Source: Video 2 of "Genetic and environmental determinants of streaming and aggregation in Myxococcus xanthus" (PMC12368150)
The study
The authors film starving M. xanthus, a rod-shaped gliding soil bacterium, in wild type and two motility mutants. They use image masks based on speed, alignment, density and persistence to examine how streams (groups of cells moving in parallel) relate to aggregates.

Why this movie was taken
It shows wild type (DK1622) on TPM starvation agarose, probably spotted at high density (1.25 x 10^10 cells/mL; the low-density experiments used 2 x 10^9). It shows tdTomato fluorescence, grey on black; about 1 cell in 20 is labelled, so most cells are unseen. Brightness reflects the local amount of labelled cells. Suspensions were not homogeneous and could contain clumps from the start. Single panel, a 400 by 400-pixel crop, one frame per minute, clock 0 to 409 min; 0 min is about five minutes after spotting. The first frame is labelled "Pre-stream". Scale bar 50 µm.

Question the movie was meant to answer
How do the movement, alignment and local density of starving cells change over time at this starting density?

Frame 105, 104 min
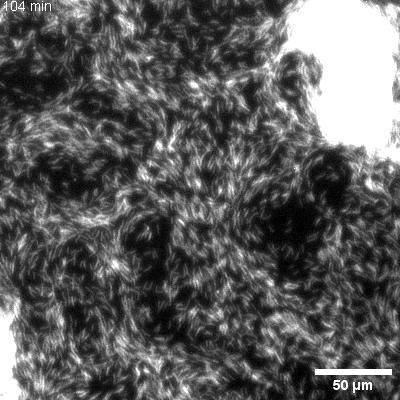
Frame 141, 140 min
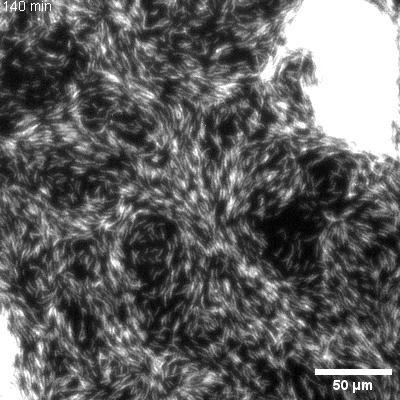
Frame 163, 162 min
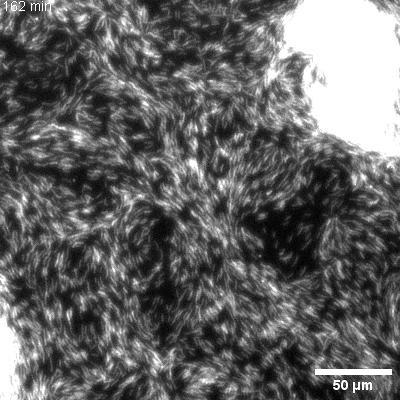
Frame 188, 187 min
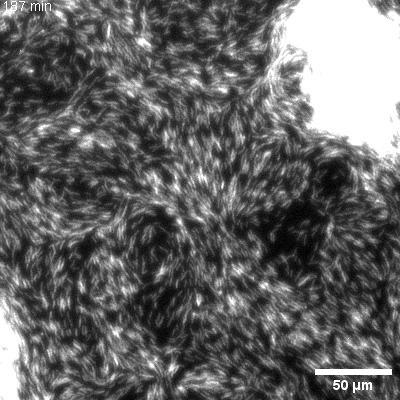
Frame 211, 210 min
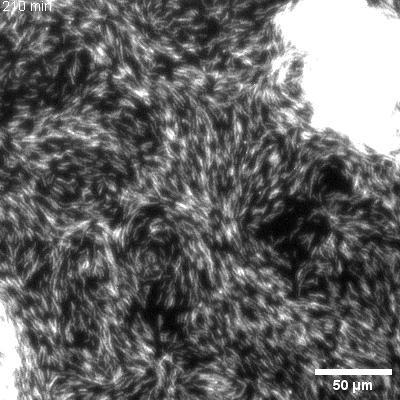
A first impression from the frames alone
The fan's orientation stays at one place for about five hours while the cells in it turn over within minutes. Frames: the fan is recognisable by frame 105, its base remains between the same two pockets to frame 410, and its axis returns after disruption at frame 310 and repair by frame 325. Notes: moving cells shift about 2-3 µm per minute and small arrangements are replaced in minutes. Established: active nematic defects often move in dense gliding layers, and slime trails can steer cells. Inference: something pins the pattern, such as slime or matrix tracks, agarose texture, the sparse pockets acting as boundaries, or the anchored large clump.

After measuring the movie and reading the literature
Crowded starving bacteria keep their grain for hours
In three films of crowded starving Myxococcus the map of cell directions stayed largely in place for hours across the whole field, not only in one fan, and the cells seemed mostly to shuttle along fixed lines; why it stays is untested.

What could not be tested comes first: no cell could be followed for hours at this labelling, and no stain, mutant or scrambling separates crowding from slime. Cause is therefore inference.

In this film of crowded, starving Myxococcus the central fan keeps its place. A template of its orientation at frame 200 matches the same spot in all 31 sampled frames after 105, with a median shift of 3.7 µm. It is Video 2, the field in Fig. 3C, and it does not drift.

Three parts of the reader's account change. The fan's pattern is already there in the first 20 minutes (match 0.78), before frame 105. It is not broken at frame 310: the match stays at 0.93 or more. And it is not unique: 27 of 27 sites hold their pattern (0.79-0.93; fan 0.92, near the top). By the reader's own test a fan-specific pin is not needed.

Cell turnover is overstated. Small arrangements lose half their similarity within about four minutes, yet the director-aligned correlation stays centred on zero shift for 20 minutes, spreading about 7 µm along the axis and hardly across it. The authors' sparse tracks give 29 µm net displacement before aggregation at high density, against 63 µm at low.

The most informative result is the comparison. Director correlation after 100 minutes is 0.83, 0.77 and 0.68 in 3 of 3 high-density movies, against 0.11 in the single low-density wild-type film, 0.49 in A+S- and 0.44 in A-S+. Sparse label does not explain the wild-type gap (0.73 against 0.15 after thinning). Scaled by fine-texture turnover, high-density memory is still longer: over 100, 85 and 55 fold, against 16, 37 and 3.

Several measurements limit this. A-S+ cells move as little as high-density wild type yet remember less, so slowness alone fails; but smoothing lifts A-S+ to 0.72, so its value is uncertain. Late in its film low-density A+S- reaches 0.56, above Video 4's late 0.47. Slow patches within a field do not remember longer. Field-wide, the first 20 minutes predict the pattern 300 minutes later only moderately (0.49, 0.42, 0.32).

I favour crowding: packed reversing rods run along their own axes and inherit their neighbours' direction. Slime or furrow guidance may contribute; density edges look weak.

The paper plots aligned and stream area over time (Figs S2, S3) and short displacements, but in the parts I read not whether orientation stays in place. I rate this a new case of a known kind.

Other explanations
1. Slime, EPS or furrow tracks hold the axis (about 25% as main cause; may act together with crowding). For: little lateral spread; HD memory exceeds turnover; trail-following and furrows are documented. Against: LD wild type can also lay slime (established knowledge) but loses its pattern in tens of minutes (half-life 12 min); A+S-, which has the slime-linked gliding system, loses it in about 80 min. Not testable here: no stain, no matrix mutant.
2. Sparse pockets, density edges or the clump pin the pattern (about 12%). For: coarse brightness is inherited (frame 1 vs 301 r=0.66); fan director lies along contours, 0.26-0.61 to frame 321. Against: whole-field alignment 0.17-0.44 to frame 321, 0.07 at 361; density falls to r=0.17 by frame 401 and fan contour alignment to -0.20 at 361 while the fan match is 0.79; all 27 sites persist.
3. Fixed agarose texture (under 5%): not testable directly; same agarose recipe in LD, where the pattern is lost.
4. Artefact: camera pattern, drift, averaging (under 3%). Texture correlation is about 0 at 200 min, drift 0.04 px, and the same measure finds loss in LD.
5. Selection: crops were centred on a future aggregate. Explains a striking mid-field fan, not persistence at other sites.

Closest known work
Nearest opened: PMC12368150 (source): same movies; short HD displacement, higher HD alignment, plateau of stream area. Left as new: the orientation map itself stays in place for hours in 3 of 3 HD movies, is partly present before streams, and outlasts texture turnover more than in the low-density movies.
PMC11754464 (opened in passages): tracks half-integer defects and polar order in thin M. xanthus layers; the passages read concern minutes around layer formation, not hours-long fixed directors.
PMC4881031 (opened in passages): furrow and matrix trails in M. xanthus under a coverslip on nutrient medium; same idea of a persistent guide, different assay.
PMC4550276 (opened in passages): simulation, slime-trail following lets reversing cells cluster; no hours-long director measure in the passages read.
PMC10019763 (search abstract only): myoblast sheets, matrix linked to defect behaviour; different system.
Copenhagen 2021 and Thutupalli 2015, cited by the source, were not found in the searchable set and not checked; they could hold defect-lifetime data.

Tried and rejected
Special pin under the fan: not needed, 27 of 27 sites persist. Break at 310 and repair: no. Shared mean orientation as the cause: removed; 180-degree nulls -0.17 to 0.10. Sparse label as the cause of the LD wild-type loss: rejected, but not excluded for A-S+. Slowness alone: fails against A-S+. Slow patches remember longer: not seen. Density contours as sole template: weak. Drift, duplicated frames: absent.

